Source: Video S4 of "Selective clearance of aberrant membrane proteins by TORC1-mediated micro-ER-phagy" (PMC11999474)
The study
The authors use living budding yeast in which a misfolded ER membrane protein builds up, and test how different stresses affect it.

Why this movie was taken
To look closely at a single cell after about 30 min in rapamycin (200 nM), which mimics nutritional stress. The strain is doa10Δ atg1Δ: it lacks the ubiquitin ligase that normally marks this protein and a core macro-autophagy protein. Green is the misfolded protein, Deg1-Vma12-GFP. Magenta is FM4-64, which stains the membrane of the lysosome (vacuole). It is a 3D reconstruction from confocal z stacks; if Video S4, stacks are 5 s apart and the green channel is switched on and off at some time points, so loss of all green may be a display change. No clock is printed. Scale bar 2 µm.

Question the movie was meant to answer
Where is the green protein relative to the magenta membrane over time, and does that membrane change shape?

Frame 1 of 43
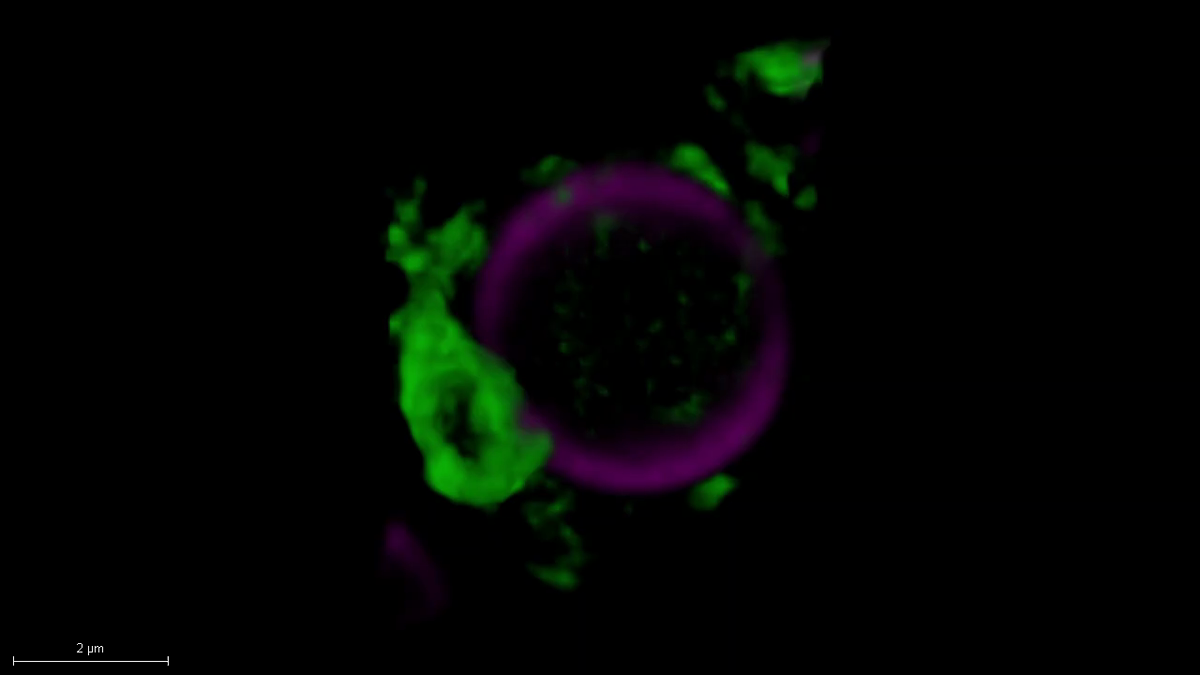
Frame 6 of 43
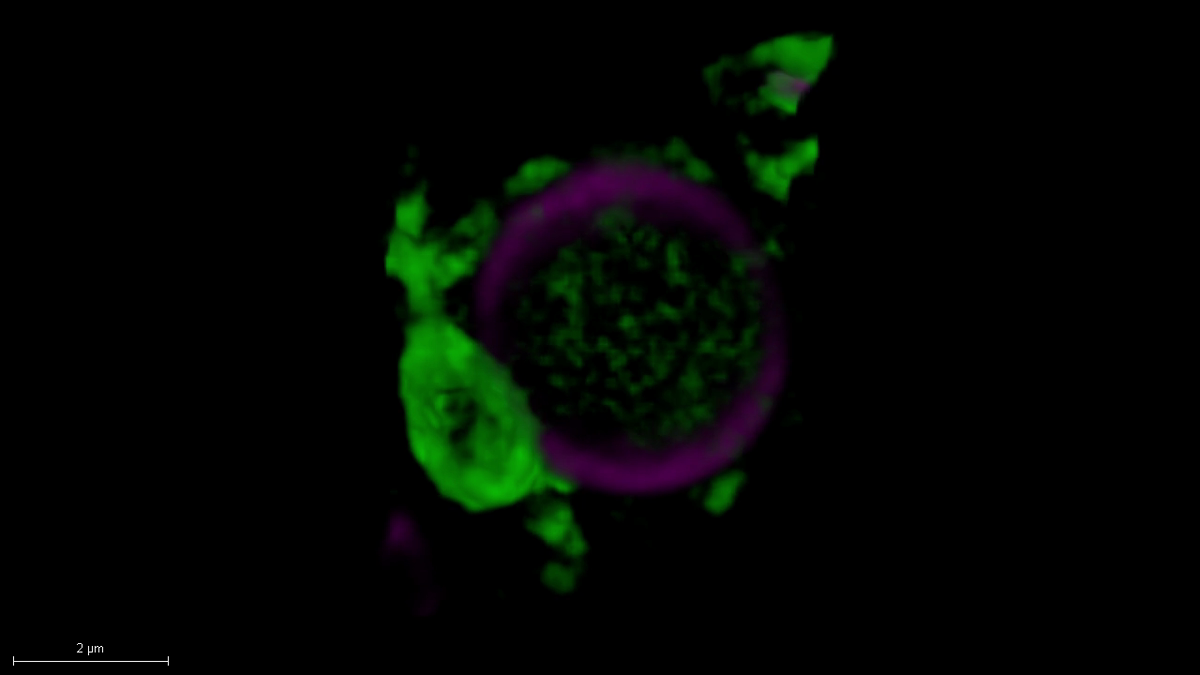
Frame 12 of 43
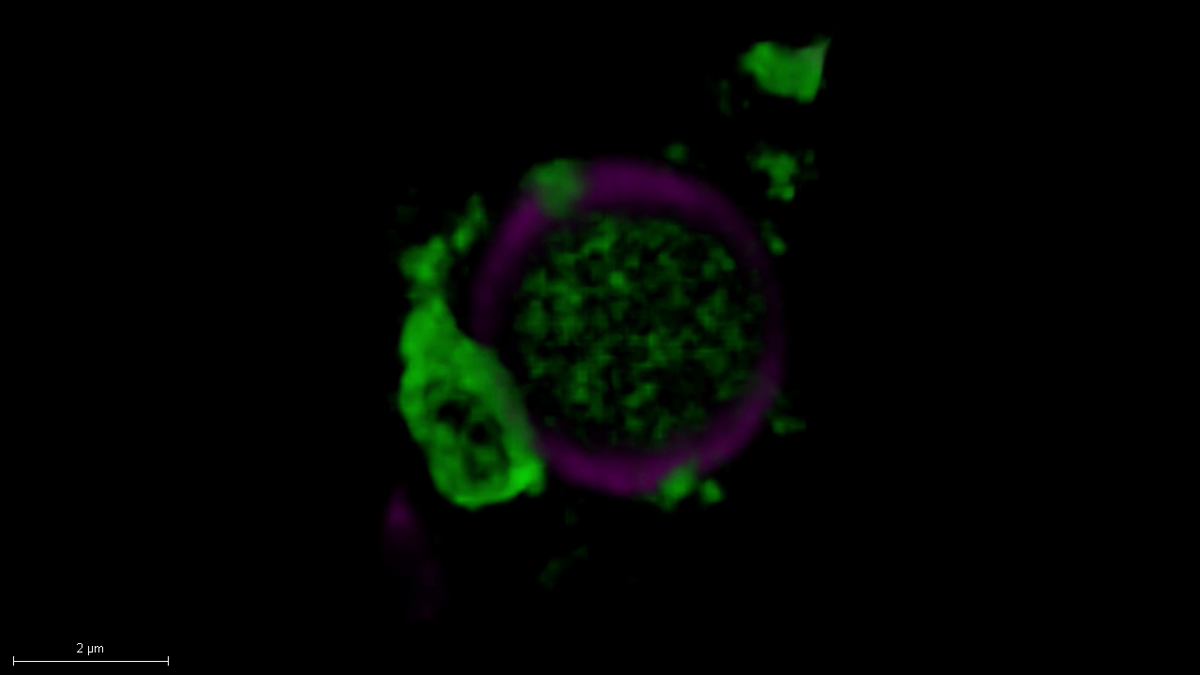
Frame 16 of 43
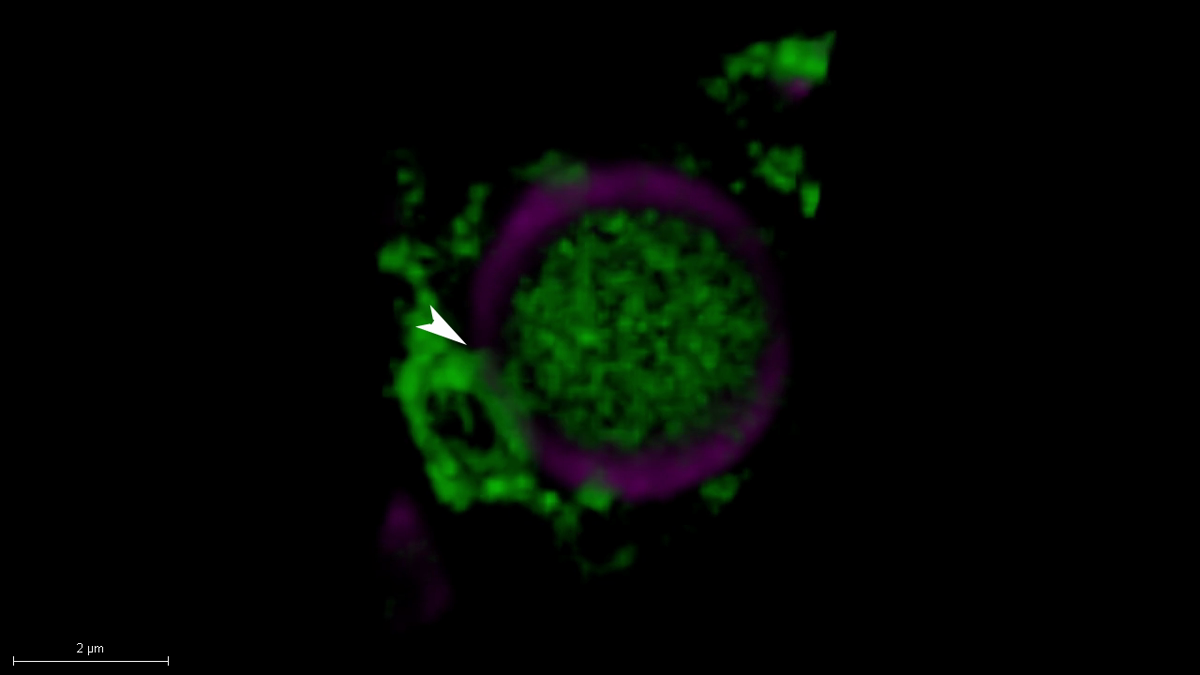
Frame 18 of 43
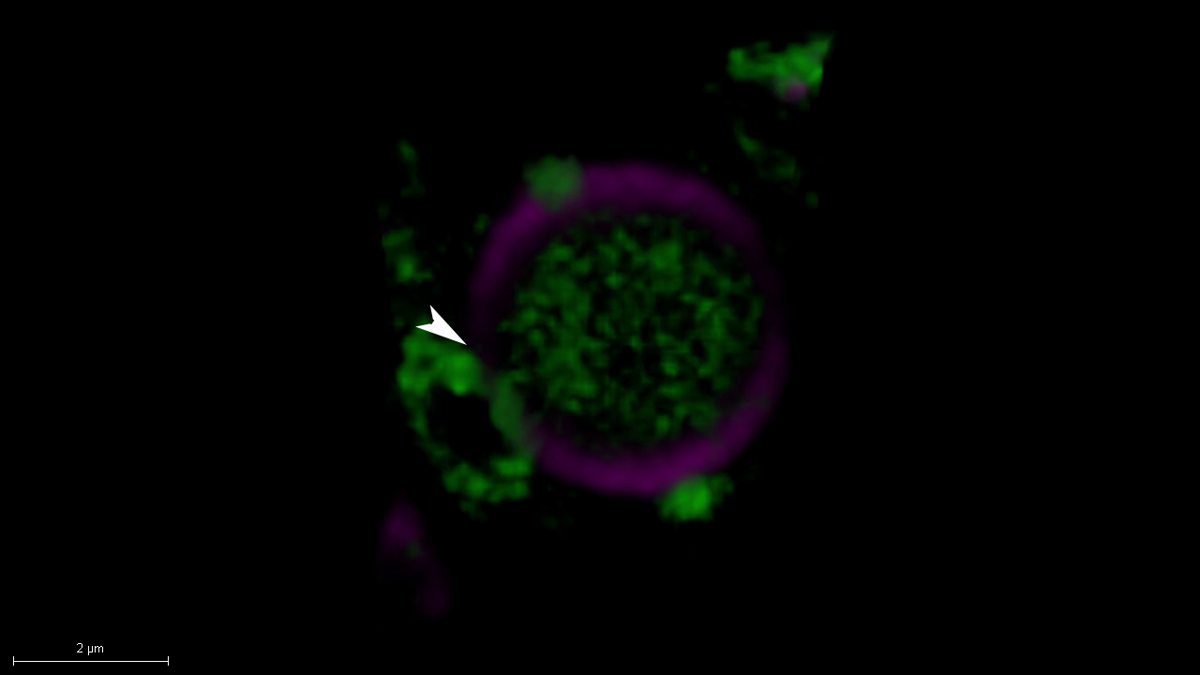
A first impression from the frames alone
The brightness order of lumen and nuclear envelope reverses within one short series. Seen: at frame 1 Deg1-Vma12-GFP is bright in the nuclear envelope and the lumen holds only sparse specks. By frames 36-38 the lumen is almost continuous and the envelope is reduced to fragments or absent, while the FM4-64 outline keeps about the same diameter. Both compartments flicker together from stack to stack, but their trends run in opposite directions, and one common gain change or equal bleaching cannot swap their order. Inference: GFP delivery without Atg1 is one explanation. Others are dequenching of GFP already in the lumen as its pH rises, rising vacuolar autofluorescence, or faster bleaching of the envelope over a stable lumen background. No entry event was seen, and the change seems fast for bulk transfer if stacks really are 5 s apart.

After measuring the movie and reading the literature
Green swap from nucleus to vacuole, one cell
In one rapamycin-treated yeast cell the green signal inside the vacuole rises while the green nuclear envelope fades, a swap the authors already show and read as delivery; in the one ESCRT-mutant movie checked, the green faded with no vacuole gain, so fading alone does not show transfer.

The swap is in the pixels, in the one cell this movie shows. Over twenty distinct renderings the lumen's rendered green rises about seven-fold and the nuclear envelope falls to 8%; their ratio goes from 0.07 to above 15, crossing one between frames 12 and 14, while the FM4-64 ring stays level. The compartments flicker together, but a shared gain cannot reverse their ratio.

It is not new. Figure S2B prints this cell over 0-85 s and the text says empty vacuoles became filled with GFP. The authors' protocol paper says GFP disappears from the cytoplasm and accumulates in the lysosome. The file is most likely Video S3.

The tests that would settle the cause could not be run: raw stacks, untagged treated cells, a pH sensor, reduced illumination. Cause is therefore inferred.

Seen here: at frame 8 the lumen is at 60% of its late mean while the envelope is at 98%. Between bright stacks 16 and 38 the lumen gains 7% and the envelope loses 87%. But dim stacks show some further lumen rise, the lumen falls back at frames 10 and 24, and same-cell green is roughly level, as transfer would give. The fill is uniform from frame 6 with no detected front.

Three other movies could be compared. In one vps27-delta movie, a mutant for which the paper reports no vacuolar GFP, total green falls to 15% with a dark lumen: green can fade without delivery. In the one CMAC movie total green drops 70% before the vacuole turns green, then total doubles as green appears locally in the vacuole. That is the reverse order from this cell, so 'lumen first' is not a rule, and local entry supports delivery. In the one no-rapamycin cell green barely fades (92%), which speaks against uniform bleaching unless settings differed.

My reading, about 50%, is a composite: a real luminal rise, which may include delivery, plus an ER fade that includes bleaching or another non-delivery loss. The authors' reading, that most lost cargo is delivered within these 90 s, keeps about 35%; display scaling or focus alone about 15%. Genetics and free-GFP blots support the pathway over hours, and nothing here challenges that. The limit is narrow: this movie does not by itself measure how much green moves over seconds.

Main caveat: these are processed renderings, so fold changes and plateaus are not photon counts. Video S4 itself was not opened.

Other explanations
1. Micro-ER-phagy delivers most of the lost cargo within these 90 s (authors' reading): about 35%. For: rapamycin- and ESCRT-dependence, free GFP on blots, local entry in the CMAC movie, roughly level same-cell total. Against: order of events in this cell, uniform fill with no front, fade without delivery in the vps27-delta movie.
2. Rendering threshold, per-stack scaling or defocus alone: about 15%. For: shared flicker, nonlinear render. Against: lumen/NE ratio changes over 200-fold, FM4-64 flat, total was allowed to fall about 7-fold in supplement-16.
Possible causes of the lumen rise inside the composite, not added to the total, none tested: dequenching of soluble GFP if pH rises (fits a uniform rise; no pH reading); autofluorescence (lumen stays dark in supplement-10 and -16, but no untagged treated cell).
3. One global gain change: excluded by opposite trends. Faster ER bleaching over a stable lumen: does not explain an absolute lumen rise unless display scaling changed.

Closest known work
Nearest: PMC11999474 (source, opened), same cell, same swap, explained as micro-ER-phagy.
PMC12365329 (authors' STAR protocol, opened): 'During the span of the video, the GFP fluorescence disappears from the cytoplasm and accumulates inside the lysosome', read as delivery; 488 nm at 50%, 200 ms per slice; lists blind deconvolution. Same finding.
Left as new: only a measured time order in one cell and a measured fade in one vps27-delta movie; neither is a new phenomenon.
PMC4163648 (opened, passages): core-Atg-independent uptake of ER whorls into the vacuole; differs in DTT/tunicamycin stress; no such 90 s swap in passages read.
PMC7718758 (opened, passages): light effects and bleaching in yeast; not this swap.
PMC7542719, PMC6744375 (search openings only): ESCRT/TORC1-controlled microautophagy of vacuolar membrane proteins.

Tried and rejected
Global gain change: rejected by opposite trends. Entry front from the NE contact: not found, but 5 s sampling and noise could miss it, and no positive control was run with this measure; in the CMAC movie local entry is visible by eye. Bleaching common to all movies: not supported, supplement-10 is stable; its lumen rises x18 only from near zero (0.01 to 0.2 grey levels). 'Lumen first' as a general rule: rejected, supplement-4 shows the reverse order. Vacuole outline as a diameter measure: discarded, its search box cut the ring.

